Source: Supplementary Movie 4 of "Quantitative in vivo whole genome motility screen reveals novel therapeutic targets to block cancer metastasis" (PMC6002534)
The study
The authors inject human HEp3 cancer cells (epidermoid carcinoma) into the veins of shell-less chicken embryos. Cells lodge in the chorioallantoic membrane (CAM), a thin vascular, collagen-rich tissue, and grow into metastatic colonies. shRNA knockdown is used to test which genes matter for cell motility in living tissue.

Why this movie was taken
It compares cells in metastatic lesions of two kinds, by intravital two-photon imaging. Left: control HEp3 cells with scramble shRNA. Right: HEp3 cells with shRNA 1 against KIF3B, a kinesin motor gene (label Kif3bsh1). Tumour cells carry GFP, apparently shown cyan; collagen fibres are seen by second harmonic generation (SHG, no dye), apparently blue-violet. 20 frames, clock 0 to 57 min. Scale bar 100 µm.

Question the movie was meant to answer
Does lowering KIF3B change how cancer cells in a lesion behave and interact with the surrounding collagen, and if so, how?

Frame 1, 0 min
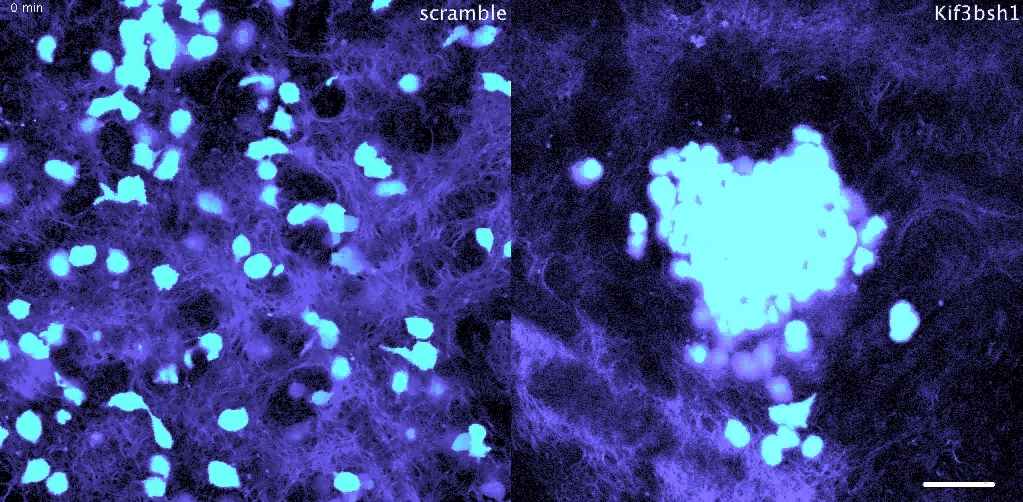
Human HEp3 carcinoma cells, lodged in the chick CAM after travelling through its vessels, are growing here as metastatic lesions within a living stroma. Fibrillar collagen, which gives the SHG signal, forms a mesh that can both confine tumour cells and give them something to grip. To spread, a cell usually extends an actin-driven protrusion, adheres to fibres and pulls its body forward, while microtubules help maintain front-rear polarity. KIF3B works with KIF3A in the kinesin-2 motor, which carries cargo outward along microtubules; other work links it to transport of adhesion proteins and a matrix protease. The experiment asks whether dispersal fails when this motor is reduced.

The two lesions already differ. Control cells are scattered singly or in small groups through a dense mesh, and several are elongated, angular or tailed, shapes that suggest migration. Most KIF3B-knockdown cells are packed into one colony over 200 µm across, with rounded cells at its rim and only a few satellites, one of them pointed. This architecture built up before filming, so it probably reflects poor dispersal, though stronger cohesion could also explain it. The collagen signal is weaker around the colony, but imaging depth or local tissue differences could cause that. Motility itself cannot be judged from one frame.

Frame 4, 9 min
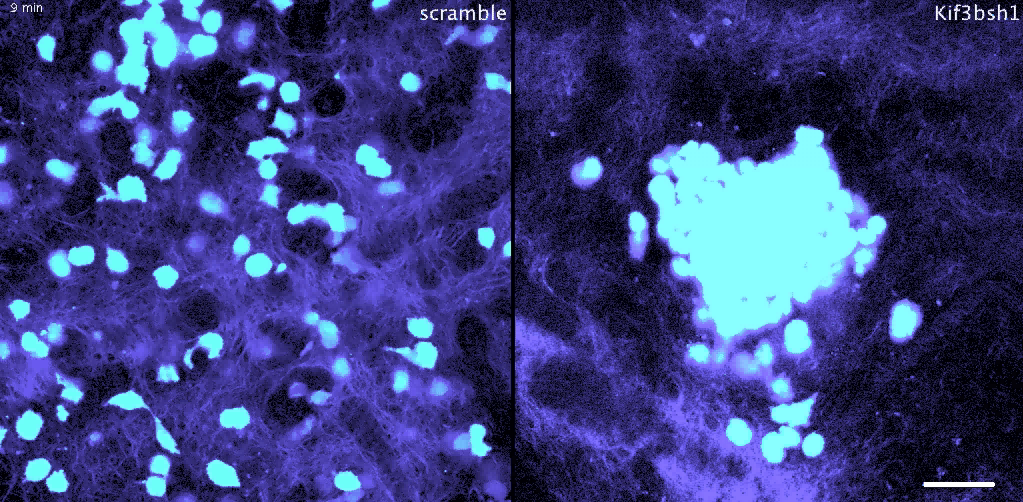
Most control cells remodel their shape without travelling, but one is already moving, in the way expected of slow mesenchymal migration: grip fibres, extend a front, then pull the body after it. In the stretched pair, the lower cell pushes its tip about 13 µm further from its partner in 9 min and its body follows by roughly 8 µm, so the link between them narrows to a thread. That thread could be a trailing tail under tension. A rounded cell just below the pair grows a short sideways spike. Another cell lies bent around a collagen-poor gap: its body and a separate bright arm were both there at the start, and the faint join between them now brightens, either because cytoplasm flows in or because the bridge comes into focus. The well-tailed cell draws its tail tip in by a few µm while its body stays put, so a polarised shape alone does not mean travel.

The KIF3B-knockdown colony sheds no visible cell, but the lobed tip at its upper corner leans outward by about 5 µm. Its satellites barely move, although the pointed one pulls in its blunt end a little while keeping its spike, so edge activity is not abolished. Deeper cells below the colony look sharper, probably from a small focus shift. Nine minutes is too short to establish a motility defect.

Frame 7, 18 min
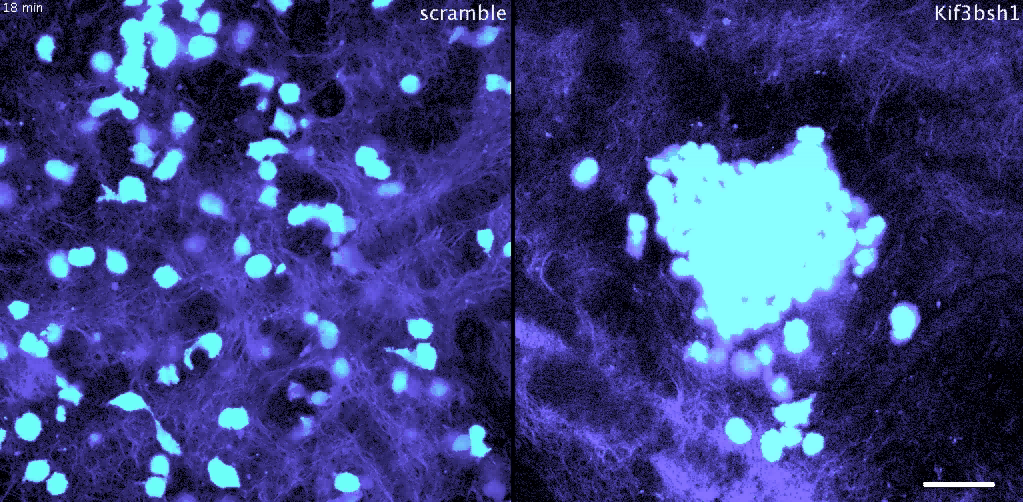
Control cells go on probing and reshaping while most bodies stay in place, and the lower cell of the stretched pair remains the exception. Its body gains about another 6 µm, but its front hardly advances, so the rear is now catching up: protrusion came first and contraction follows, the usual order in mesenchymal movement. The thread to its partner holds. If it is a trailing tail, its rear adhesion has not let go; a lasting bridge between two cells is equally possible. The join in the bent cell fills completely, making one continuous crescent along the edge of its collagen-poor gap, probably because the fibre border guides its process. A rounded cell near the edge of the lesion grows a small point over the last few minutes.

The KIF3B-knockdown colony still sheds no visible cell, but it is not static. Its upper corner has now leaned outward by about 8 µm since the start, while the neighbouring rim stays put, and a satellite that looked round has become oblong, partly because a fainter part of it brightens. The pointed satellite shrinks slightly but keeps its spike, so reduced KIF3B has not made every cell round. Collagen around the colony flickers in sharpness, but its arc-shaped fibre persists, which fits small focus changes better than remodelling. The contrast so far is mainly in architecture and in the variety of protrusions.

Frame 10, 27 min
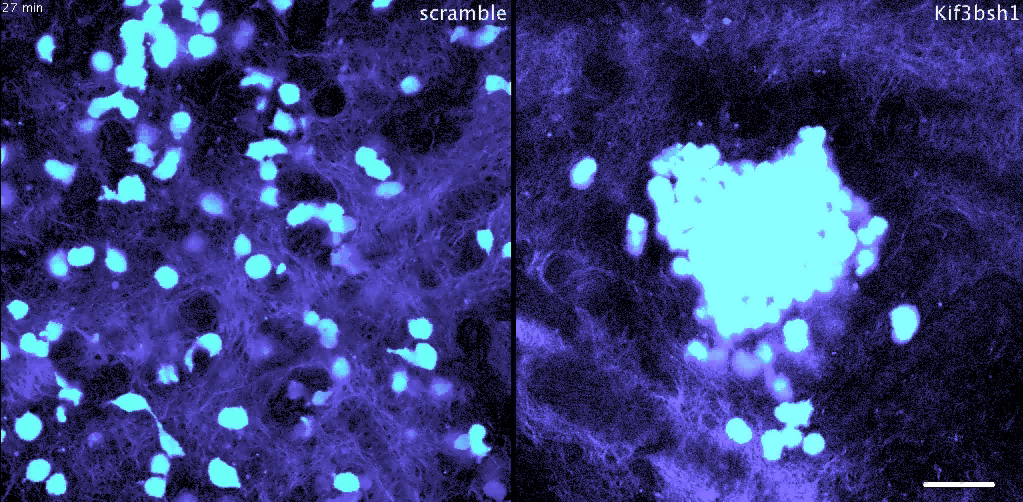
Control cells still turn contractility into shape change more often than travel, but the stretched pair is now moving at both ends. The lower cell's body has shifted about 20 µm since the start, roughly one cell radius or more, at an average of about 0.7 µm per minute. The upper cell begins to follow: its body moves a few µm toward its partner and its far end tapers. Both cells shift in the same direction while the thread between them holds, so the pair may be travelling in file, or tension along the link may be pulling the follower. The crescent-shaped cell keeps much the same outline around its gap, with its arm slightly dimmer, and the tailed cell keeps its shortened tail.

The KIF3B-knockdown colony loses no visible rim cell. Its upper corner continues to lean outward, by about 11 µm in all, and the oblong satellite lengthens slightly. The pointed satellite loses most of its spike between 18 and 27 min and its outline contracts, a retraction without any body movement toward the spike. That protrusion therefore failed to become travel, though one cell cannot set a protrusion lifetime. Curved fibres beside the colony sharpen while the older arc stays put, which fits a focus change better than collagen remodelling. A difference in migration speed across the lesions is still not evident.

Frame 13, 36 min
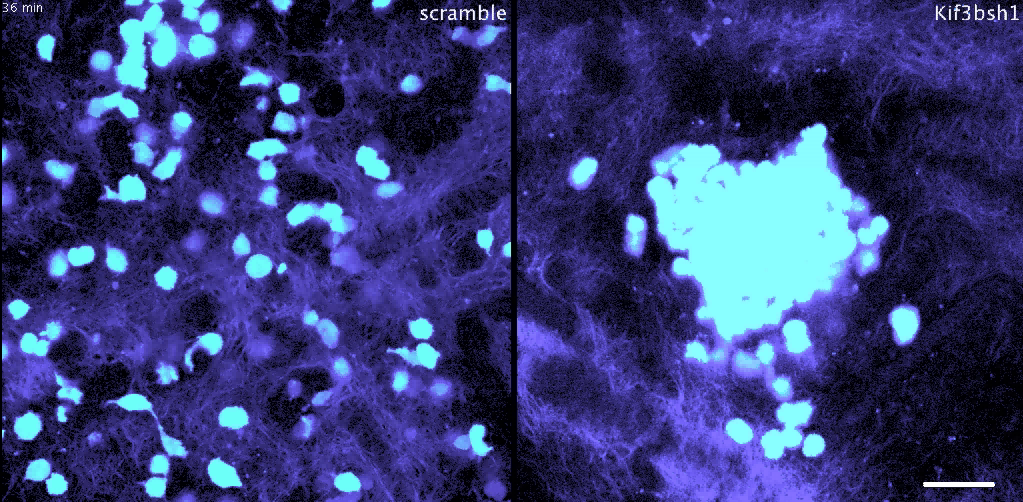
One control cell now shows the rear half of the migration cycle clearly. In the stretched pair, the upper cell's body moves about 5 µm closer to its partner, and its far end collapses into a thin process, about 17 µm long, whose tip stays where the cell edge used to be. This is what a trailing retraction fibre should look like: the body contracts away while an old adhesion holds. The lower cell's body moves on by about another 4 µm and the thread persists. Other control cells probe without gaining ground. The tailed cell pushes out a small spike on the side opposite its tail, a small cell beside the crescent-shaped one looks more spiky, and the ragged cell higher in the lesion draws in part of its side process. The crescent's arm fades at 33 min and partly recovers; collagen signal across this lesion also falls by about a tenth, so this cannot be called contraction.

The KIF3B-knockdown colony keeps most of its rim, but its upper corner has now reached about 14 µm beyond its starting position and narrows from a two-lobed end toward a single point, still attached. The once-pointed satellite has lost all but a stub of its spike, while the oblong one keeps lengthening. Shape change clearly continues with reduced KIF3B; what is not seen is a cell leaving.

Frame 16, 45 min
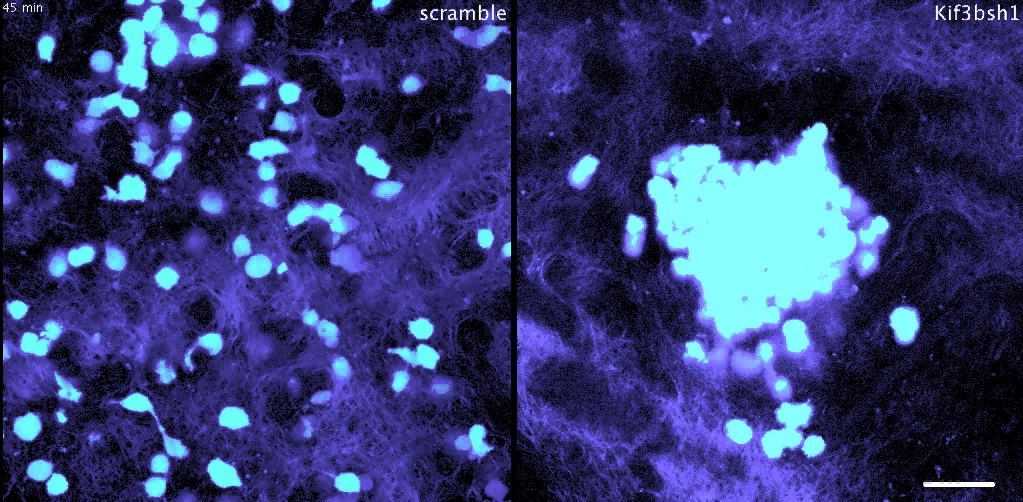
Control cells extend new processes while others keep contracting toward one end. A rounded cell near the lesion's lower edge sends out a very thin process, at least 20 µm long and clear by 42 to 45 min, from a spot where it had carried only a small bump. Its straightness suggests that it probably follows or probes a fibre; the body does not follow. In the stretched pair, the upper cell's body moves another 3 to 4 µm toward its partner, still leaving its thin trailing process behind. The lower cell becomes more compact: its front has stalled, its rear keeps drawing in, and the thread lengthens slightly, as expected if its body shortens against an anchored link. A small spiky cell beside the crescent-shaped one elongates, and the tailed cell's new spike shortens again, so that protrusion lasted only minutes. The crescent's arm thins after 39 min, but its body does not swell and its deeper neighbours dim, so a depth change explains this as well as contraction.

The KIF3B-knockdown colony now holds its upper corner at nearly the same reach, and the tip there keeps narrowing. The oblong satellite lengthens a little more, while the formerly pointed one stays blunt; brightness changes in cells below the colony fit a depth shift. Tight packing hides most of the colony's cell borders, so only rim cells and satellites can be compared fairly with controls.

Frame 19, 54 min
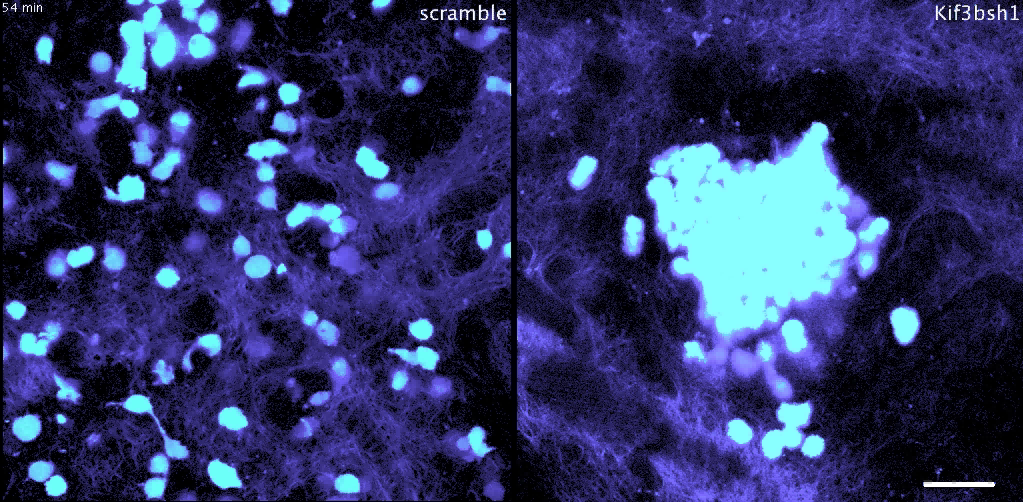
The stretched pair still gives the best evidence of movement in the control lesion, and it is slowing. The upper cell's body has moved about 16 µm toward its partner since the start and trails a thin process about 25 µm long whose tip has hardly shifted. The lower cell's body is about 29 µm from where it began, but gained only about 2 µm in the last 9 min. The thread between them still holds. Both cells have therefore travelled without releasing their links, which suggests that rear detachment limits how far they get. After 54 min, a stable bridge between the pair seems as likely as a trailing tail, whereas the upper cell's far process behaves like a true retraction fibre. The thin process near the lesion's lower edge persists but looks fainter, and the tailed cell's process tapers to a smoother point. The crescent-shaped cell keeps its form around its gap and its arm does not refill; collagen signal in this lesion falls by about a fifth over these minutes, so fading arms and cells need not mean retraction.

The KIF3B-knockdown colony still loses no visible rim cell. Its upper corner keeps its outward reach and ends in a narrow tip, and its satellites hold position with little further change in shape. Low motility is visible in both lesions, and the colony's compactness is consistent with poor dispersal over days, but this hour does not directly show a difference in speed.

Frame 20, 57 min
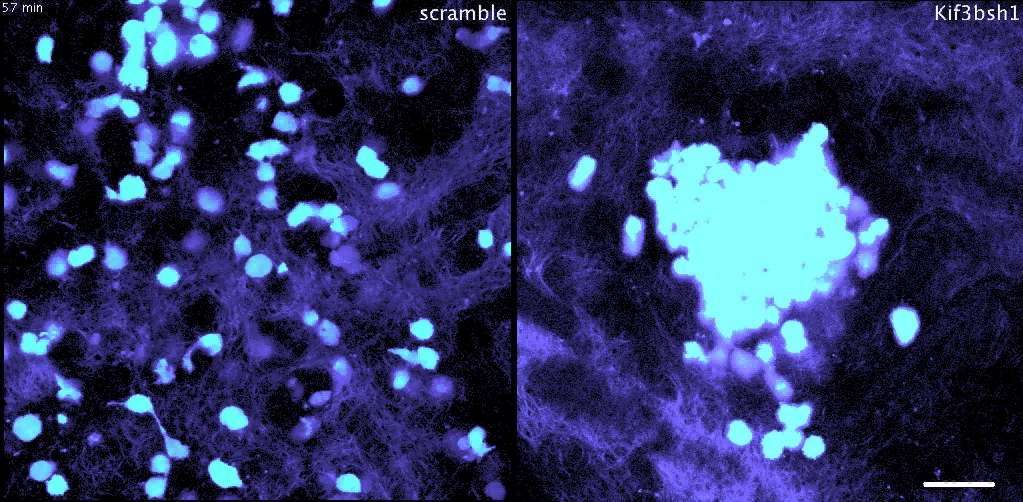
Control cells end the hour mostly where they began, with one clear exception. The median cell that could be followed throughout shifted only about 3 µm, yet the stretched pair moved in the same direction, the lower cell's body by about 30 µm and the upper's by about 18 µm. The thread between them and the upper cell's trailing process are both still attached, so movement went ahead without final rear release. The crescent-shaped cell keeps its arm along the collagen-poor gap, with no clear change in this last 3-min step. Both tumour-cell and collagen signals in this lesion are now much weaker than at the start. SHG does not bleach as a dye does, so a depth or illumination change is likely, and the loss is not evidence of collagen degradation.

The KIF3B-knockdown colony keeps its rim and its narrow outward corner. The satellites that could be followed shifted about 4 µm at the median, no less than most controls. Fibres beside and below the colony change sharpness while their layout persists, which points to depth rather than remodelling.

Over 57 min, the movie shows scattered, shape-changing control cells, two of them travelling, against a compact knockdown lesion whose edge moves but releases no cell. Reduced KIF3B may impair dispersal, perhaps through altered kinesin-2 delivery of adhesion or matrix-degrading proteins, but neither mechanism is visible. One lesion per condition, with such different packing, cannot separate lost motility from stronger cohesion.

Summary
HEp3 cells that spread through a collagen mesh must extend protrusions, grip fibres, contract and release their rear. Kinesin-2, which contains KIF3B, carries cargo along microtubules that could support these steps; in other work, KIF3A depletion in MDCK cells slows migration and dampens leading-edge microtubules [PMC3641035]. At 0 min, control cells are scattered through the mesh, whereas most KIF3B-knockdown cells form a compact colony with few satellites. These arrangements arose before filming.

Over 57 min, most control cells reshape near fixed positions (median net shift about 3 µm). The stretched pair is the exception: the lower cell's body moves about 30 µm, and the upper cell's follows by about 18 µm, leaving a thin trailing process from about 36 min. Another cell extends a fine process at 42 to 45 min.

The knockdown colony sheds no visible cell, but it is not static. By 36 min, the pointed satellite has lost nearly all its spike, a rounded satellite has become oblong, and the colony's upper corner reaches outward. Collagen shows no convincing remodelling; the control lesion's SHG signal falls by over a third together with its cells, which fits a depth or illumination change.

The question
The movie answers partly. Lowering KIF3B is associated with compact growth and little dispersal, clear already at 0 min and unchanged at 57 min. Only control cells show body travel of a cell length and long, anchored tails, consistent with KIF3B supporting invasive behaviour; KIF3B knockdown also reduced migration and invasion of breast cancer cells elsewhere [PMC7851081]. However, that travel comes from one pair, and tracked satellites shifted about as much as typical controls (median about 4 µm), so a general speed difference is not evident. Shorter-lived protrusions with reduced KIF3B would fit the satellite spike lost between 18 and 30 min, while control tails lasted to the end. But one control spike also came and went within minutes, so these few cases cannot set lifetimes. Collagen interaction is less clear: controls lie among dense fibres, but weaker SHG around the colony could reflect depth or local tissue. One lesion per condition, with saturated cells inside the colony, cannot separate motility from cohesion, seeding or growth.

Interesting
First, the control pair moves in one direction while joined by a thread from start to end, and the upper cell leaves a process whose tip stays put. I am confident of the movement and of the anchored process, which is probably a retraction fibre. The thread between the cells could be another such fibre, an intercellular bridge or a late division remnant. Membrane, tubulin and midbody markers, with z-stacks, would distinguish these, and cutting the thread would show whether one cell pulls the other.

Second, the crescent cell follows the border of a rounded collagen-poor gap, and the join between its body and arm brightens by 18 min. The gap may be a vessel, and its border a guide for the process. I am moderately confident of the alignment. Later fading of the arm cannot be read as contraction, because the body does not swell and the whole lesion dims. Vessel labelling and volumetric imaging would test guidance.

Third, the knockdown colony's upper corner extends about 14 µm by 36 min, narrows and remains attached, while a nearby satellite elongates. I am fairly confident of the extension, but less so of its cause. Residual motility held back by cohesion is possible, as are incomplete knockdown or passive tissue strain. Stronger cohesion is not an automatic result of weaker kinesin-2: loss of its adaptor KAP3 weakened cell adhesion in gastric cancer work [PMC8943207]. Mosaic labelling, an RNAi-resistant KIF3B rescue and weakening of cell–cell adhesion could separate them.

